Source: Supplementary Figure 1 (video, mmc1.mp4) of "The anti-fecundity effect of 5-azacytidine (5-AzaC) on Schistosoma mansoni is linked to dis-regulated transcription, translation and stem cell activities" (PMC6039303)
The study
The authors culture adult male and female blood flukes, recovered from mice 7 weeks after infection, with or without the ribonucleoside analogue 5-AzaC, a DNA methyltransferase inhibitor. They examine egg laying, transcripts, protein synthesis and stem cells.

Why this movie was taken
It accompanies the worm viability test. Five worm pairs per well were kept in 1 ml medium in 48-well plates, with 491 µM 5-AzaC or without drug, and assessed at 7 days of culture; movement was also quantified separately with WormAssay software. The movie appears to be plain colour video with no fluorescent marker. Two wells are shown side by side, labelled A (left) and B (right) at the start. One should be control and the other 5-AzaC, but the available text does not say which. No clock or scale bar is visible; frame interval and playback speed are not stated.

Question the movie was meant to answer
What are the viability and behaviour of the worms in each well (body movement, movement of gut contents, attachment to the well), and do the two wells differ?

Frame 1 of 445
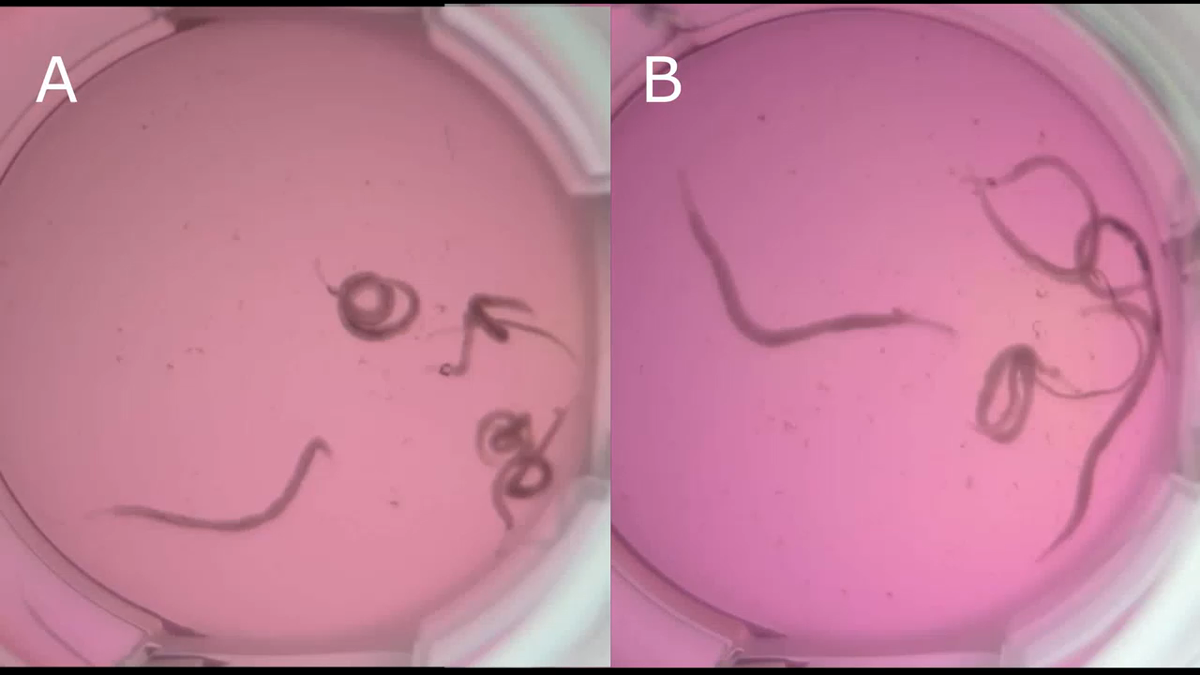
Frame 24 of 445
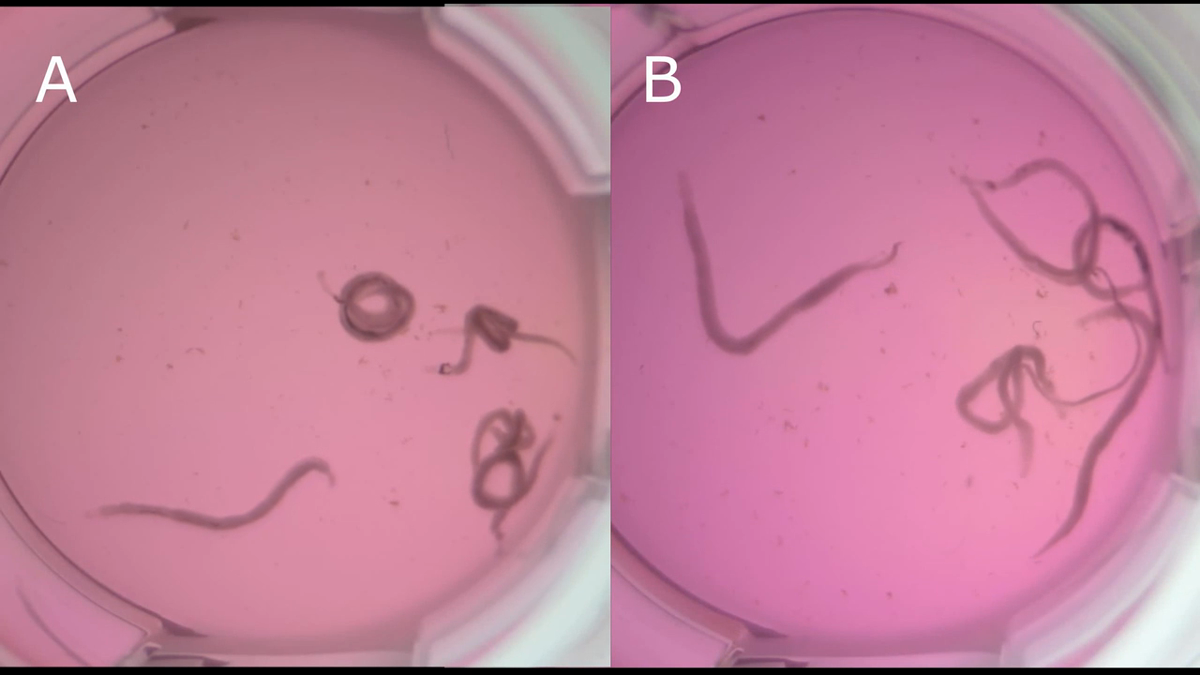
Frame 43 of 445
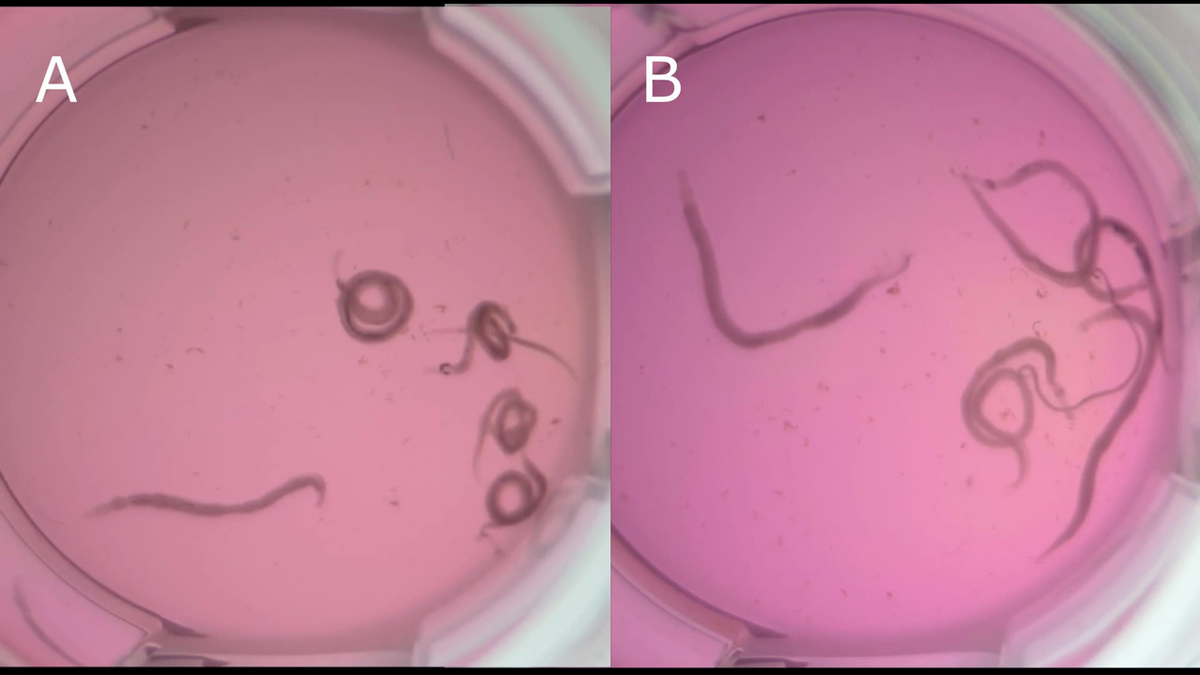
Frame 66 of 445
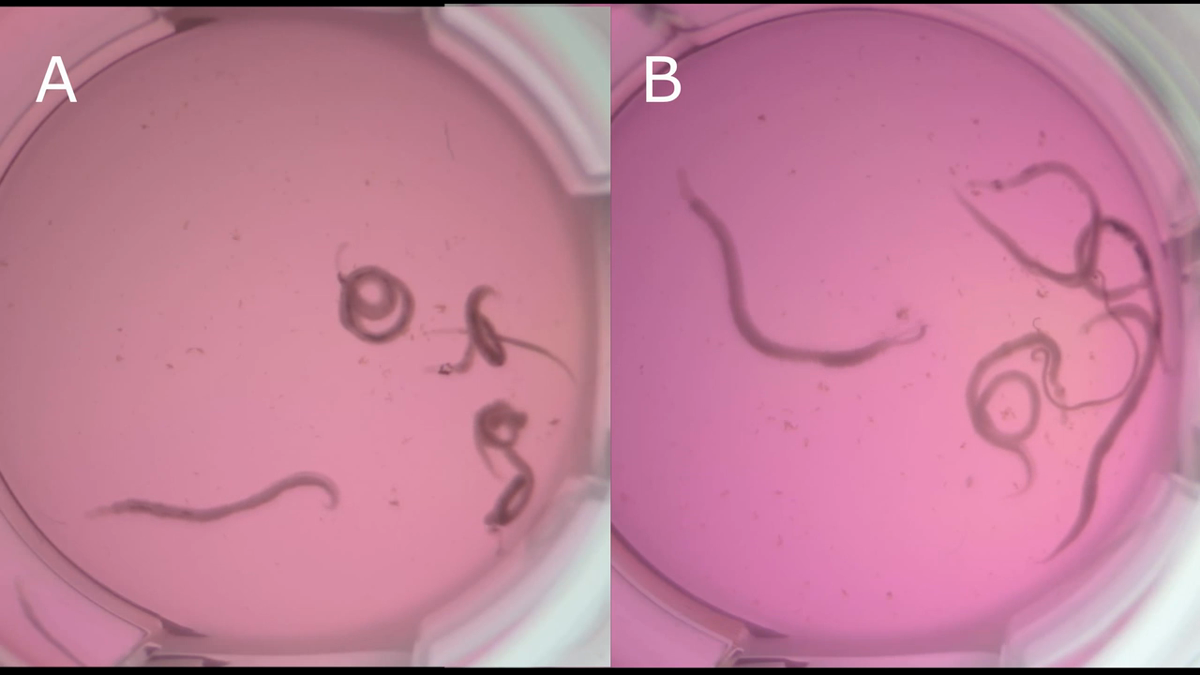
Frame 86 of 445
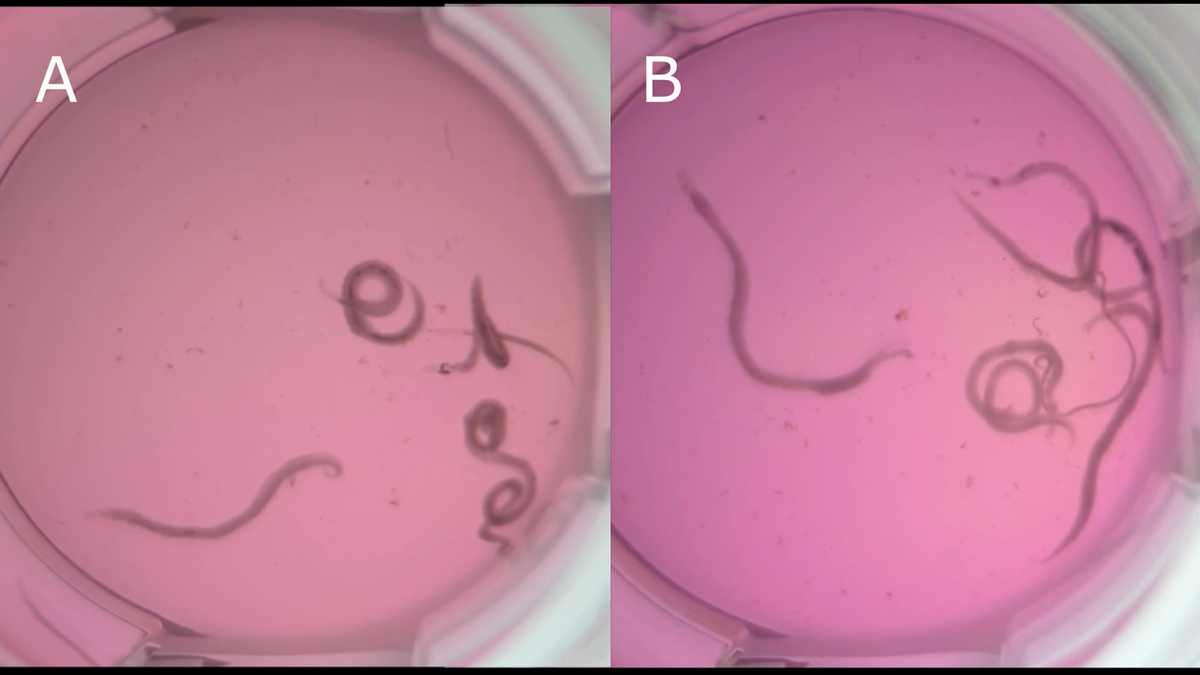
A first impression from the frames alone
Four of A's five bodies or pairs stay wound in compact coils throughout, while B's worms open and straighten. Seen: A's ringed, folded and two wall worms loosen and rewind, but I never see one straighten fully. In B, the free worm unfolds nearly straight and the folded worm pays out a long limb. Inference: A's worms may have a raised resting longitudinal-muscle tone or biased motor output that still allows cycling, which is different from paralysis or death. A motion score alone could miss such a posture phenotype. Drug effect, handling or chance are all possible with one well each.

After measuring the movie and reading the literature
Drug-treated flukes stay coiled more than controls
In the one pair of wells filmed, four of five fluke bodies or pairs kept in 5-azacytidine stayed wound in coils while still moving, but one of about four or five control bodies stayed just as coiled, so a drug effect on posture is possible but not shown.

The test this claim most needs, coiling scored blind in replicate control and treated wells, cannot be run: the paper offers one film with one well of each. The test that could be run, a count, does not separate the wells: four of five treated bodies or pairs are coiled against one of about four or five controls (Fisher p = 0.21), and worms sharing a well are not independent.

Living schistosomes bend, coil and stretch, and a movement score says little about which shape they hold. The supplementary legend settles what the first reader could not know: A received 5-azacytidine and B is the control.

What is seen in A holds up. The ring and folded bodies never spanned more than 112 and 123 pixels, while A's open worm spanned up to 252. The two wall bodies could not be measured apart, but by eye each keeps a loop or bundle in the frames viewed, even when the lower one pays out an S-shaped limb near frames 84-108. All change shape, so none is dead or paralysed in this clip.

The stated contrast with B is weaker. Only B's free worm straightens, reaching a ratio of 0.94. Its wall bodies are extended from frame 1 and barely move (turnover 0.07-0.18). Its folded body stays coiled for the whole film, as a helix around frames 150-285 and a ring by 300-315. And one of A's five is open throughout.

The cause is untested. Raised longitudinal muscle tone should shorten a worm; a coil needs one side of the body to dominate (inference). Medium colour differs between wells, but so does white plastic. Motion does not help: B exceeds A for whole wells, A slightly exceeds B once B's free worm is left out.

The paper calls the groups equally active and attached, and I found no posture statement. Fig. 1B shows treated wells moving more on average, with a wide control error bar and no significance mark. The other supplement I could open, mmc8, is an unrelated genome plot. The nearest paper opened describes coiling of male worms in primaquine, with severe surface damage. Left as new would be only the link to 5-azacytidine in moving worms; the authors' 2011 paper could not be reached.

I conclude ordinary variation and mechanics are most likely (about 62%), with a drug effect on posture possible (about 20%) and a culture or handling difference next (about 15%). Blind coil scoring over the authors' three wells per condition, then washout, would decide it.

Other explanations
1. 5-AzaC biases posture toward coiling without stopping movement (about 20%). For: 4 of 5 in the treated well; the paper's Fig. 1B shows treated wells moving more on average (about 5.4 versus 2.8 units read by eye, n=3, no significance mark), so altered motor output is conceivable; ion-transport genes are down in treated females. Against: one well; 1 coiled control; 1 open treated body; p = 0.21; in this film A does not move more overall; expression was measured in females, from 48 h cultures, while the bodies here are unsexed, probably males or pairs at 7 days. Raised longitudinal muscle tone is wholly untested; symmetric longitudinal contraction should shorten a worm, a coil needs one side to dominate (inference).
2. Culture condition or recent handling differs between wells (about 15%). For: medium RGB 200,134,150 (A) versus 220,128,176 (B). Against: white plastic differs too (200,186,192 versus 218,208,215), so camera or lighting contributes; pH unmeasured.
3. Image or projection artefact (under 3%): tilted rings change apparent size, but coils are directly visible.
4. Paralysis or death in A: excluded within this clip; every treated body changes shape (turnover 0.16-0.30).

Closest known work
Nearest opened: PMC5354608 (by keyword), primaquine 20 µg/mL, coiling of the adult male body in scanning micrographs. Same: coiled drug-exposed S. mansoni. Different: other drug, severe tegument damage; here the worms still move. Left as new: only the possible link to 5-AzaC in moving worms, which one well cannot establish.
PMC6039303 (opened): same film; reports movement, not posture.
PMC4438872 (opened by keyword): calmodulin knockdown gives contraction waves in living adults; a posture/muscle phenotype, but not coils and not a drug.
PMC6078403 (opened by keyword): amines change larval length and motility, scored separately; larvae, no coils.
PMC6023120 (opened by keyword): DNA-methylation reader; nothing on posture found.
PMC4034476: only background on praziquantel contraction. PMC7284125: hypermotility only.
Opened by keyword, no match for coiling: PMC3894222 (26), PMC2702839 (19), PMC4982595 (27), PMC5136632 (28), PMC4193788 (33), PMC8263063 (34).
Seen in search only: PMC3269415 (WormAssay). The authors' 2011 5-AzaC paper was not reached under the id tried, so a posture remark there is not excluded.

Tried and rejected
Spliced or repeated frames as the cause: none that matter. Skeleton length on coils was unreliable because overlapping loops merge, so Feret diameter of opened masks was used. Boxes could not separate A's two wall bodies or B's tangle; these were scored by eye, not blind. Whole-well motion as a readout: the A/B order reverses without B's free worm. Medium colour as pH: rejected because white plastic also differs. Nine literature searches returned no 5-AzaC posture report.

